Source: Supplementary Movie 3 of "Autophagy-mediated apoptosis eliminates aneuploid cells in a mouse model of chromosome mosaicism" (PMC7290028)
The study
The authors make mosaic mouse embryos by joining four control blastomeres with four blastomeres from embryos treated with reversine (0.5 µM, four- to eight-cell division). Reversine blocks the spindle assembly checkpoint and causes chromosome segregation errors. The paper calls treated cells aneuploid and control cells diploid, and follows both through implantation.

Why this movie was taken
It follows an eight-cell chimera with its trophectoderm left in place. It was transferred to a foster mother at the early blastocyst stage, recovered 12 h after implantation, and imaged live during 36 h culture in IVC medium. Red is membrane tdTomato (mT/mG), marking diploid cells; green is histone H2B-GFP, marking nuclei of aneuploid cells. Single panel, spinning disc confocal. Methods give stacks every 10 min (70 µm deep, 2 µm steps); the file has 20 frames with no printed clock or scale bar, so the interval between frames and the time covered are uncertain. Tissue regions are not labelled.

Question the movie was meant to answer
How do the green aneuploid cells behave over time in an embryo that implanted in vivo?

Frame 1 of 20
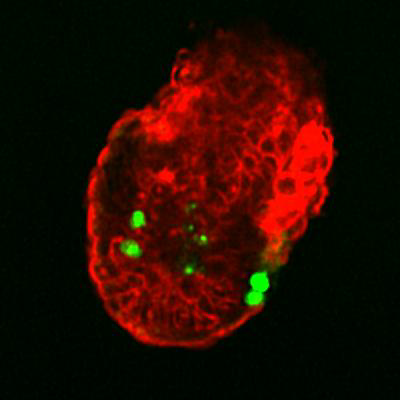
This is a mouse embryo just after implantation, when the blastocyst's epiblast normally proliferates and polarises into an epithelium, primitive-endoderm derivatives cover it, and trophoblast builds the extraembryonic side that meets the mother. This embryo began as half diploid and half reversine-treated blastomeres. Reversine disables the checkpoint that holds anaphase until chromosomes are attached, so the treated cells probably carry varied gains and losses, with protein imbalance and stress. The experiment asks whether they persist, divide or die beside diploid neighbours; H2B-GFP reports their chromatin.

Diploid cells already build most of the visible embryo: tdTomato membranes outline packed cells throughout, including elongated cells fanning inward from one rounded end, which could be epiblast or endoderm-covered epithelium, though regions are unlabelled. Few aneuploid cells remain visible, far below the half-share at aggregation, although cells outside this optical view could be missed. Two nucleus-sized H2B-GFP bodies lie near one flank and two very bright, rounded ones touch at the opposite margin, perhaps recent sisters or condensed dying nuclei. Several much smaller specks in the interior look like chromatin fragments, probably apoptotic debris, but micronuclei or partly sectioned nuclei are possible. Loss may therefore have started before filming; later frames must test this.

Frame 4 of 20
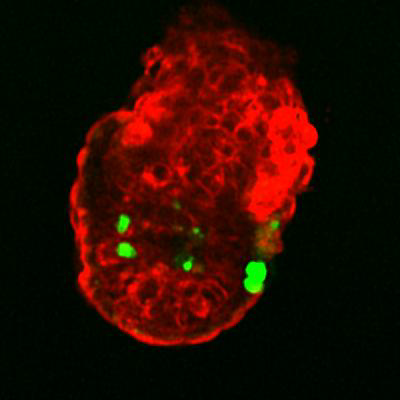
Aneuploid cells are neither expanding nor being cleared wholesale over this interval. The two H2B-GFP nuclei on the flank persist with only modest shape changes, and neither clearly divides. The marginal pair stays intensely bright and pressed together instead of separating and decondensing, which weakens my suggestion of recent sisters. Condensed dying nuclei remain possible, but each body looks larger than a flank nucleus, whereas dying nuclei usually shrink; saturated signal exaggerates that size. Large living nuclei, perhaps trophoblast, which becomes polyploid after implantation, fit at least as well.

In the interior, the upper small specks fade while the lowest stays bright. That would fit digestion of apoptotic chromatin by neighbours, but movement out of the focal plane could also dim them. A compact GFP spot also emerges in the hazy, mixed-signal patch beside the marginal pair, either a fragment or a nucleus coming into focus.

Diploid cells remain a continuous tissue. At the rounded end, their radial fan holds until the latest frame, when rounder outlines replace much of it. The embryo has shifted, so this probably reflects a different section through the epithelium, though some cells may be rounding for mitosis.

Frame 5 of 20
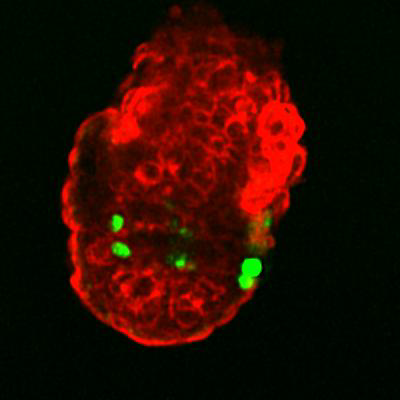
The surviving aneuploid cells are still mostly holding rather than proliferating. Both H2B-GFP nuclei on the flank remain separate, smooth and similar in size, with no condensed mitotic plate or fragmentation, so they are probably interphase cells, perhaps slow-cycling or arrested.

The marginal pair has become unequal: one body is round and intense, while its partner looks smaller and overlaps tdTomato signal at its edge. Dying chromatin that is breaking up, or being taken up by a diploid neighbour, could do this, but a slight tilt of the pair would look the same. In the interior, the brightest speck persists among fainter grains, still better explained by lingering apoptotic debris than by dividing cells.

Diploid tissue stays intact. Large, intensely labelled cells along the extraembryonic flank, possibly trophoblast, now show clearer dark nuclei. At the rounded end the cell outlines rearrange again, which could reflect epithelial movement or a changed section; no division can be followed through.

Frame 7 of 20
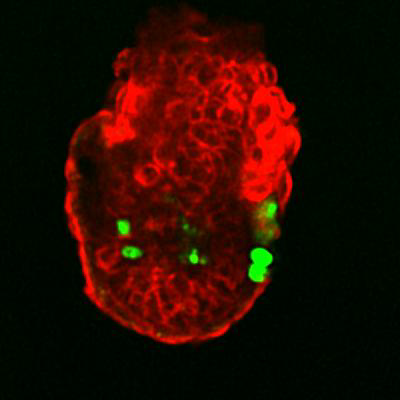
The aneuploid population is still holding, with no division and no clearance that can be followed through. The lower flank nucleus now shows a dimmer centre within a smooth outline, as uncondensed interphase chromatin around a nucleolus would, which supports a living, non-mitotic cell.

The marginal pair is again nearly equal in size and brightness, so its earlier inequality was probably a tilt, and my suggestion of breakup or uptake there loses its support. In the patch above it, the compact H2B-GFP body grows brighter, surrounded by diffuse GFP mixed with tdTomato. A dying aneuploid cell leaking histone, or debris held inside diploid cells, could give this haze, but a nucleus rising into focus could explain the brightening.

The interior debris persists as one round, bright body with small satellites, typical of apoptotic chromatin that is digested slowly. Around it, diploid cells at the rounded end again appear slender and radially arranged, consistent with an intact epithelium, probably epiblast, rather than lasting rounding for mitosis.

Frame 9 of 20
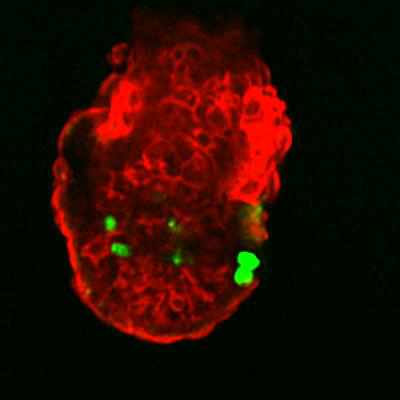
The aneuploid cells and fragments show no dependable net loss over this interval. In the patch above the marginal pair, the compact H2B-GFP body fades steadily until only diffuse signal mixed with tdTomato remains. Apoptotic chromatin breaking down would look like this, perhaps inside diploid cells that engulfed it, since phagosomal acid quenches GFP and lysosomal enzymes digest histones.

The interior debris points to a tilting section instead: the lower body loses about half its signal and its distinct satellites, while the upper speck brightens by about half. Digestion would not brighten a fragment, so tilt or a focal shift could also explain the fading in the patch, and clearance is not shown.

Both flank nuclei remain whole and undivided, still consistent with slow or arrested interphase cells. The upper one occupies about a quarter less area, probably because less of it lies in the section. The marginal pair is as intense and tightly joined as before; if these are dying nuclei, they are not yet being digested. Diploid cells keep their radial arrangement at the rounded end, where one small round outline could be a mitotic cell or merely a cross-section.

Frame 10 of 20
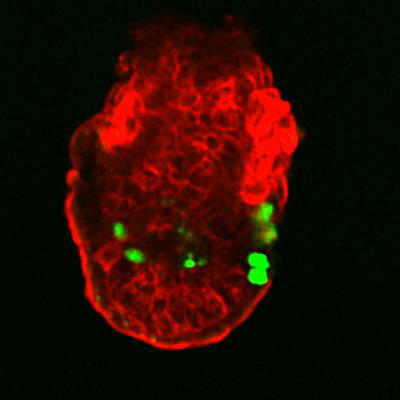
Aneuploid chromatin persists rather than disappearing. In the patch between the marginal pair and the strongly labelled, possibly trophoblast tissue, H2B-GFP returns as one compact, nucleus-sized body and a smaller one mixed with tdTomato. Digested histone would not recover this way, so the preceding fade came more likely from the optical section than from clearance. The compact body could be a surviving nucleus or condensed debris; the mixed one could be a remnant inside a diploid cell, or simply overlap between neighbours.

The interior debris agrees: the lower body regains its brightness and satellites while the upper speck dims, reversing the last change as tilt would. Its clustered fragments still favour slowly digested apoptotic chromatin.

Both flank nuclei stay smooth and undivided, and the marginal pair stays joined, though its saturated signal could hide gradual loss. Diploid cells at the rounded end now appear as a compact, curved-edged group, probably the same epithelium cut at another level.

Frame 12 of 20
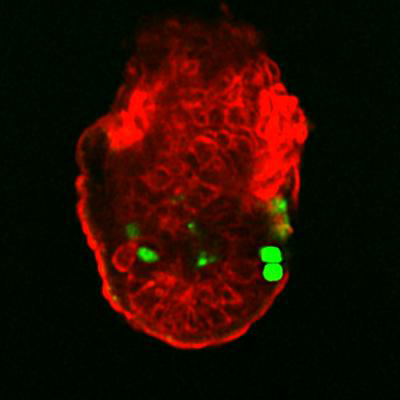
The two aneuploid nuclei on the flank now diverge. The upper one loses H2B-GFP steadily while the lower keeps its smooth, bright, interphase-like form. The fading nucleus neither condenses nor fragments, as an apoptotic one usually would, so it is more likely leaving the optical section than dying.

Beside them, a diploid cell turns from angular to round, with a complete, bright tdTomato outline. That fits cortical tension rising at mitotic entry, but its chromosomes are unlabelled and it has not divided, so a different cut through the cell remains possible. The radial diploid epithelium also returns at the rounded end, showing that the section has shifted again.

The marginal pair now shows a clean cleft, so these are two distinct bodies, still without decondensing. In the patch above, the compact body dims and becomes uneven, consistent with breaking debris, though it has faded and recovered before. Interior fragments persist.

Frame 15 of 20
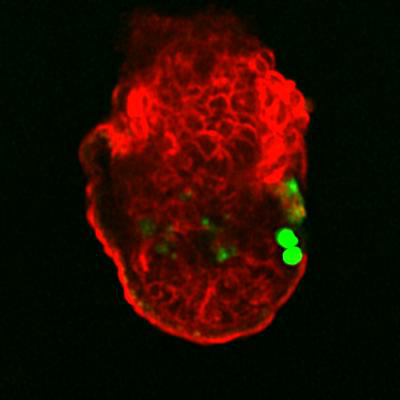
An aneuploid cell that had looked healthy now appears to die. The lower flank nucleus first loses its smooth outline and stretches into a lobed, uneven mass, then breaks into one small bright body with fainter grains, and finally leaves only dim specks carrying roughly a sixth of its earlier H2B-GFP. This order fits apoptosis, in which caspase-activated nucleases and lamina breakdown split the nucleus; in blastocyst chimeras, diploid neighbours engulf such debris (PMC4820631). A faulty mitosis could begin similarly, but no daughter nuclei form. Focal drift alone would not easily fragment a nucleus, although it may exaggerate the final dimming. The aneuploid cells are therefore not simply holding, as I suggested earlier; loss continues after implantation.

The diploid cell beside it loses its round outline without visible daughters, leaving my mitosis suggestion unsupported. It becomes a slender, intensely tdTomato-labelled strip beside the breaking nucleus, so it may be closing around the dying cell, although a cut along its edge would look the same.

The upper flank nucleus stays faint and round without fragmenting, so its fate is unresolved. The marginal pair persists, its upper body now slightly lobed, and the interior debris remains. Diploid tissue stays continuous.

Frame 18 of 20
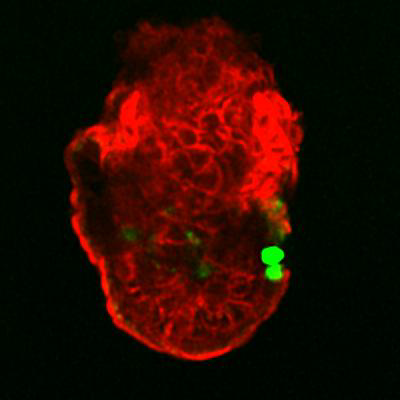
The dying aneuploid cell on the flank has now all but disappeared: its H2B-GFP specks fade stepwise to background and no nucleus re-forms there. This supports apoptosis followed by digestion of the remains, probably by neighbours. The upper flank nucleus stays faint but round and regains a little signal, so it may be alive and only partly in section.

The other remnants also lose signal. The brightest interior fragment drops quickly to a hazy spot, while the speck above it persists next to a grain that overlaps tdTomato, as engulfed debris might. The compact body in the marginal patch dims steadily. Digestion could explain both, but these objects have dimmed and recovered before.

In the marginal pair, the upper body widens to an oval and the lower shrinks and turns lobed, perhaps slow breakup, though rotation could mimic it. No aneuploid division is visible. Diploid cells remain continuous, with a clear radial epithelium at the rounded end.

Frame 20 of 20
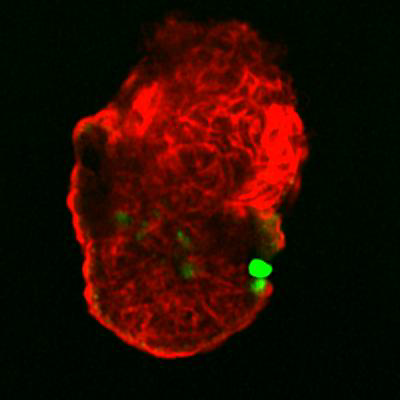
Aneuploid material dwindles further in places but is not fully removed. In the marginal pair, the lower body shrinks, then abruptly loses its saturated H2B-GFP signal and becomes a hazy patch with a brighter core, while its partner stays intense and undivided. Loss from one body alone rules out general bleaching and could mean its chromatin is breaking down. However, an earlier inequality in this pair reversed, with the same tdTomato overlap, and the embryo shifts again here, so tilt remains a real alternative. The patch above loses its last compact spot, leaving only diffuse GFP mixed with tdTomato.

Where the flank nucleus broke up, faint grains reappear beside the surviving upper nucleus, at roughly a tenth of the lost nucleus's signal. They are probably its undigested debris returning to the section. The upper nucleus itself ends slightly brighter and more compact, without fragmenting, as a living nucleus coming back toward focus would. The interior debris barely changes. Diploid cells remain a continuous tissue, with slender outlines still converging inward at the rounded end.

Across the movie, one aneuploid nucleus visibly fragments and fades to faint grains, and none clearly divides. Death without compensating proliferation is the best reading. In other work, clearing aneuploid mouse cells by apoptosis requires p53 and autophagy (reviewed in PMC11627504), but neither is reported here.

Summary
This post-implantation mouse embryo is built mostly by diploid cells, whose tdTomato membranes stay continuous and, in several frames, fan radially at the rounded end, probably in the epiblast. Aneuploid cells are already scarce in frame 1: two smooth flank nuclei, a very bright marginal pair, and small interior H2B-GFP fragments that are probably apoptotic debris. Through frame 10 these mostly persist without clear division, and several apparent losses reverse, as tilt or focus changes would cause. Between frames 12 and 15 the lower flank nucleus becomes lobed and fragments, losing more than four fifths of its signal; the authors' caption places an aneuploid apoptosis in the epiblast. Its remains almost vanish by frame 18, but faint grains return there by frame 20. The upper flank nucleus dims and blurs but does not fragment. By frame 20 one marginal body has lost most of its signal while the other remains intense. Imaged evenly over 36 h, frames would be about 1.9 h apart; at 10 min intervals, the whole movie would last about 3 h. The embryo's section grows only about 6%, whereas epiblast cell number can double within about a quarter of a day around implantation (PMC3991392). This favours the shorter span, unless culture slowed growth.

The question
The movie answers partly. The few aneuploid cells in view do not expand: none clearly divides, one dies by nuclear fragmentation (frames 12 to 18), and one marginal body may break down (frame 20 against frame 15). Frame 1 suggests loss began before filming, because far fewer than half the visible cells are aneuploid, though diploid overgrowth or cells outside the view could contribute. Earlier death is plausible: in blastocyst chimeras, apoptosis took 41% of treated inner-cell-mass cells against 20% of controls (PMC4820631). The upper flank nucleus, one marginal body and interior debris remain at the end, so elimination is incomplete here. One embryo, shifting sections, no death marker and no all-diploid H2B-GFP control prevent measuring a death rate or proving that aneuploidy caused this death.

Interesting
1. The marginal pair stays saturated and undivided through most of the movie, then one body dims abruptly. Both bodies look larger than the flank nuclei, although saturation inflates them, so they may be living trophoblast, a lineage where apoptosis of treated cells is rarer (PMC4820631), rather than condensed dead nuclei that escape engulfment. Confidence is low; lower-exposure stacks with a trophoblast marker, cleaved caspase-3 and a membrane-integrity dye would separate these.

2. H2B-GFP mixes with tdTomato in the patch beside possible trophoblast throughout (frames 1 to 20). Diploid cells could be engulfing aneuploid remains, as seen in blastocyst chimeras (PMC4820631), but overlap in depth or leaked histone is possible. Confidence is low; full stacks with LAMP1 or LysoTracker would show whether the GFP lies inside acidic compartments, and blocking phagocytosis should prolong debris.

3. Faint GFP-channel grains line the outer layer at the rounded end (clearest in frames 10 and 15). If this is visceral endoderm, which is strongly endocytic, it could be taking up material from dying cells; autofluorescent vacuoles are equally plausible. Confidence is low; embryos lacking GFP would reveal autofluorescence, and anti-GFP with endoderm markers would test uptake.

